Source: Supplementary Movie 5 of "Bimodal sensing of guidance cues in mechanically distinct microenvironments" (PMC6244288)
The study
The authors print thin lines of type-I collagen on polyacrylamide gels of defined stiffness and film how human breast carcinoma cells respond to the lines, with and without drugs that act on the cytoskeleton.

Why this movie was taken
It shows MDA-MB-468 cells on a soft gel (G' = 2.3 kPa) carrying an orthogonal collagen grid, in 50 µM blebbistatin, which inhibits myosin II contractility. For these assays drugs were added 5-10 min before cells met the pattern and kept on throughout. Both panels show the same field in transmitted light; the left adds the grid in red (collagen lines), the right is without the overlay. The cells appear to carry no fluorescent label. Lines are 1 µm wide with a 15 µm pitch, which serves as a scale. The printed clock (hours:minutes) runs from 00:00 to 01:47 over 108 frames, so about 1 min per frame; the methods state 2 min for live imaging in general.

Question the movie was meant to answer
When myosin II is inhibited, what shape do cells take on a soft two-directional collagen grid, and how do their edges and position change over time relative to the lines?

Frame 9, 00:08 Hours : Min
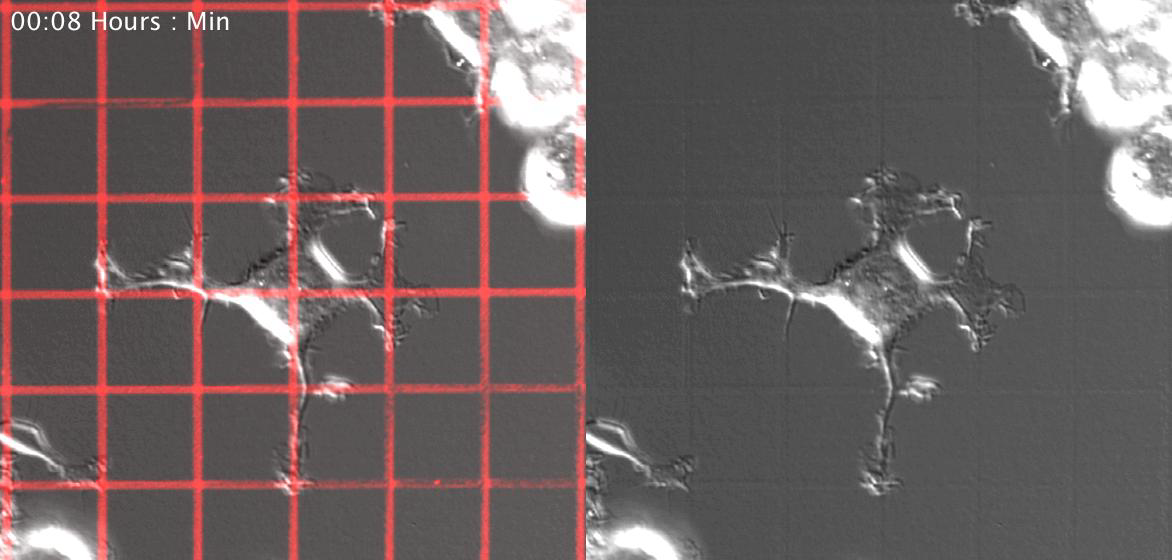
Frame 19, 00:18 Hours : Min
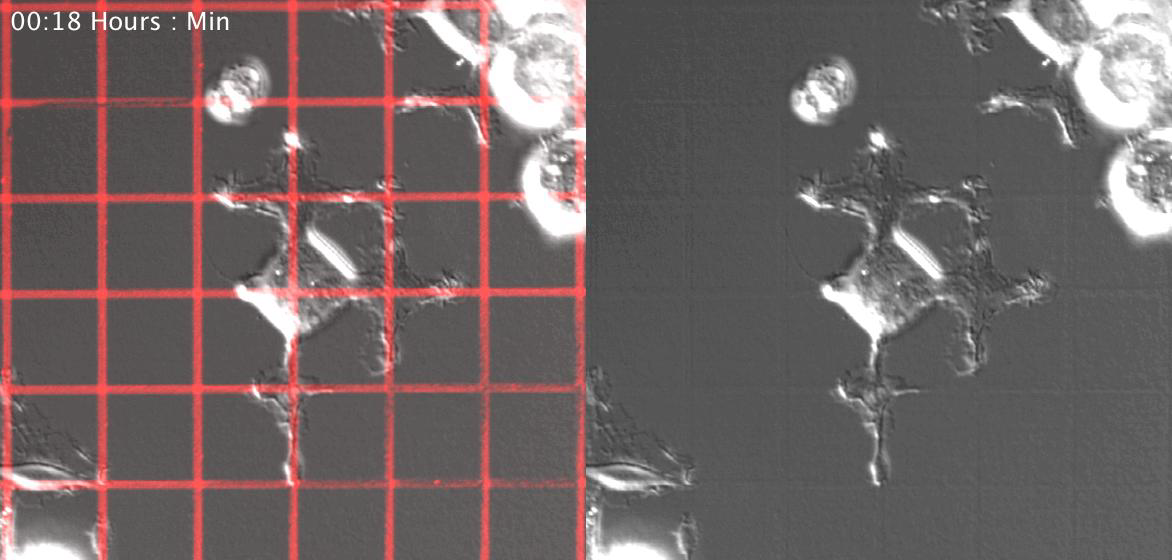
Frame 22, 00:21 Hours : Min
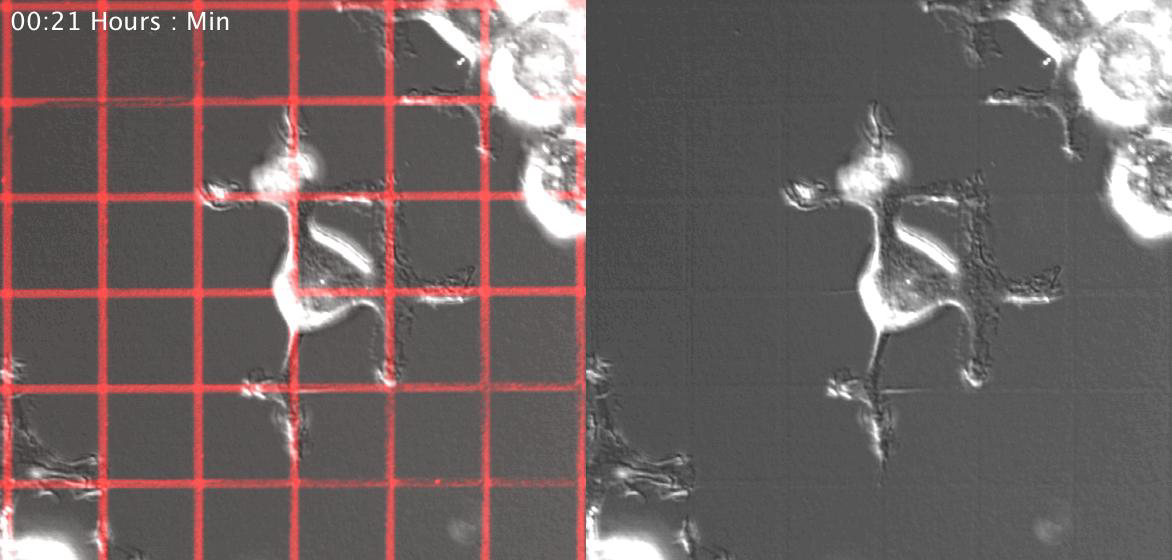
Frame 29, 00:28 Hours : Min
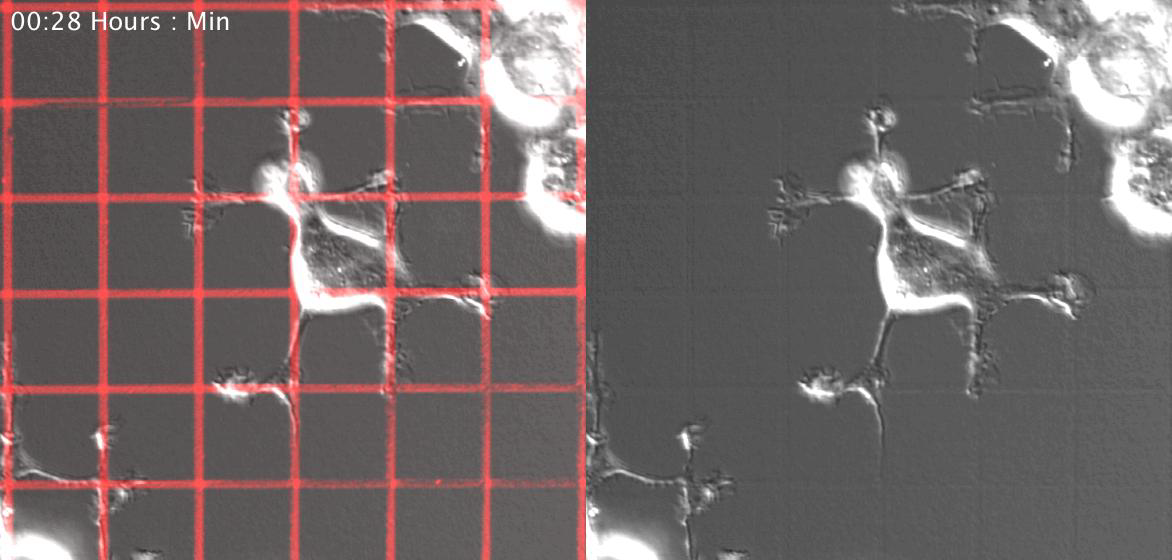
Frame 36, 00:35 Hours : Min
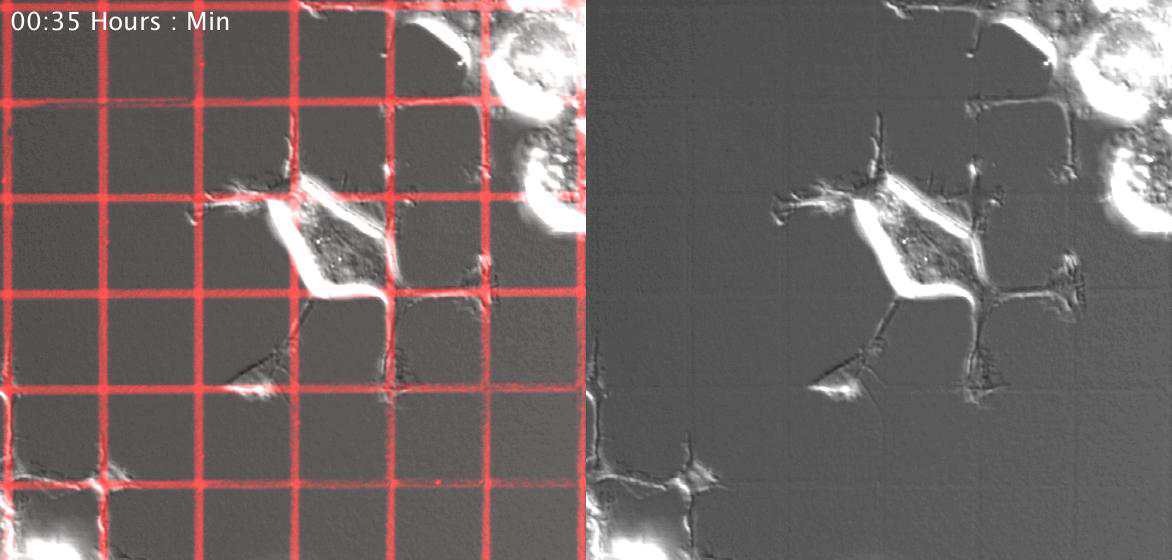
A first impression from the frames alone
The cell frames a bare square with arms, then its body fills it. Frames: two arms fork at crossings and close a ring around bare gel by about 00:10. The body edge turns from straight to bulging at 00:21, reaches the far side of the ring by 00:35, and has all but filled the half-square by 00:49. Known: the body cannot adhere to bare polyacrylamide. Inference: the protrusions may act as scaffolding, letting cytoplasm cross a non-adhesive gap with weak myosin pull. This would be a migration mode in which the route is built first and the body flows in later.

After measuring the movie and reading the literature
Cell body shifts after a trailing arm releases
In one cancer cell with weakened contractility, arms outlined an empty square and the body later moved in, but the main move started when an arm on the opposite side let go, not when the outline closed; what caused the move was not tested.

The first reader saw a myosin-inhibited carcinoma cell outline a bare square with two arms and then fill it, and proposed that the arms are a scaffold into which the body flows. Neither that cause nor mine was tested: there is one timed event, no cutting of arms and no label.

The sequence is partly there. Arms turn at crossings and close the outline by about frame 10, and by frames 44-50 the upper-right half of the square is occupied. Grid drift is negligible in the frames tested.

The timing does not fit a trigger by closure. The body front moved 0.29 µm/min before closure, slowed to 0.10 µm/min for about eight minutes after it, then sped up to 0.40-0.45 µm/min. The restart follows retraction of the long left arm, whose tip came in from 30.2 to 6.7 µm over frames 16-20. The rear moved with the front, at a width of 14.1-15.8 µm, so the body shifted as a unit. By eye, the top arm was partly withdrawn at frames 28-36 before a new ruffle covered the corner.

Counts in this movie are mixed. Of four squares outlined before entry, two were filled, one by a neighbour, and two were not entered by the central cell. The central cell also entered one square whose far side was still open by 4.7-8.6 µm up to frame 79. In four other movies, viewed by eye, one (Movie 6) shows a hole filled after being outlined, beside a partly outlined square that was left empty; in Movie 7 a body enters an open-sided square.

Several things count against my reading. The body advanced before the arm let go, a floating body landed at frame 20 just as the rear sped up, and the arm ran left while the body moved diagonally.

The best account, at about 60%, is arm competition on a network. A permissive role for the outline remains possible. The source paper describes dendritic protrusion and migration and models edges as arcs, but in what I read it does not describe this sequence; several of its figures were not opened. The nearest paper I opened reports competing-arm migration on hexagonal networks. What remains new is one timed example in a myosin-inhibited carcinoma cell. The useful next steps are to time many arm releases against body shifts, and to cut a trailing arm or a side of the outline.

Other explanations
1. Outline as scaffold that starts or permits body entry (first reader), about 15%. For: outline closed about 9 min before the main advance; 2 of 4 outlined squares in the main movie were filled, the neighbour's rising from about 0.4 to 0.93 textured share over frames 40-108; a hole in Movie 6 was filled. Against: slowing, not speeding, after closure; entry to 1 square with an open side; 2 of 4 outlined squares not entered, one bounded for about 50 min and one for about 20 min with temporary gaps up to 3.8 µm; the top arm partly withdrawn before filling. The strong form (closure triggers entry) fails here; a permissive form is not excluded.
2. Greater pull from arms on the side facing the cell cluster, without need for release, about 14%. For: 0.29 µm/min advance while those arms grew. Against: slowing while they were in place.
3. Landing of the floating body at frame 20, about 10%. For: it coincides with the rear's speed-up. Against: arm retraction began at frame 17, before contact, and advance also occurred before it and much later.
4. Drift or display artefact, about 1%: drift 0.3 µm or less in tested frames against 11.6 µm of motion.
Whether the body is suspended or touches the gel cannot be told from these images.

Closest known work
Nearest: PMC12757058 (opened at passages): macrophages and endothelial cells on adhesive hexagonal networks; competing arms extend and retract and so move the cell and set its direction. Same: line network, many arms, body motion tied to arm competition. Differs: cell type, hexagons. Left as new: one example in a myosin-inhibited carcinoma cell on a square grid, with front and rear timed against outline closure and arm retraction.
PMC6244288 (source, opened): same cells and grid, dendritic migration, arc model; no entry sequence in what I read.
PMC7511357 (opened at passages): protrusions bridge non-adhesive gaps; blebbistatin plus Y-27632 lets cells reach more stripes. Differs: no body entering an outlined square.
PMC5662575 (opened at passages): myosin-inhibited cells' protrusions follow fibres individually; a splitting protrusion at a crossing fibre is shown in the control series.
PMC8391736 (abstract only): arcs on micropatterns without NM IIA contractility.

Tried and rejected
A last-bright-pixel front tracker jumped to arm ruffles; replaced with a continuity tracker. The first right-edge trace was clipped at 8.6 µm and was repeated with a wider window. Texture share inside squares cannot separate body from ruffles or passing debris, and falls over smooth body, so it is only a guide. Gap length on a side cannot tell an arm from a body edge, or whose arm it is. My first version said 0 of 4 movies repeat; rechecking a check shows a hole in Movie 6 filled after being outlined, so that is now 1 of 4. Not run: release-to-move lag over several events; measurement in the other movies.

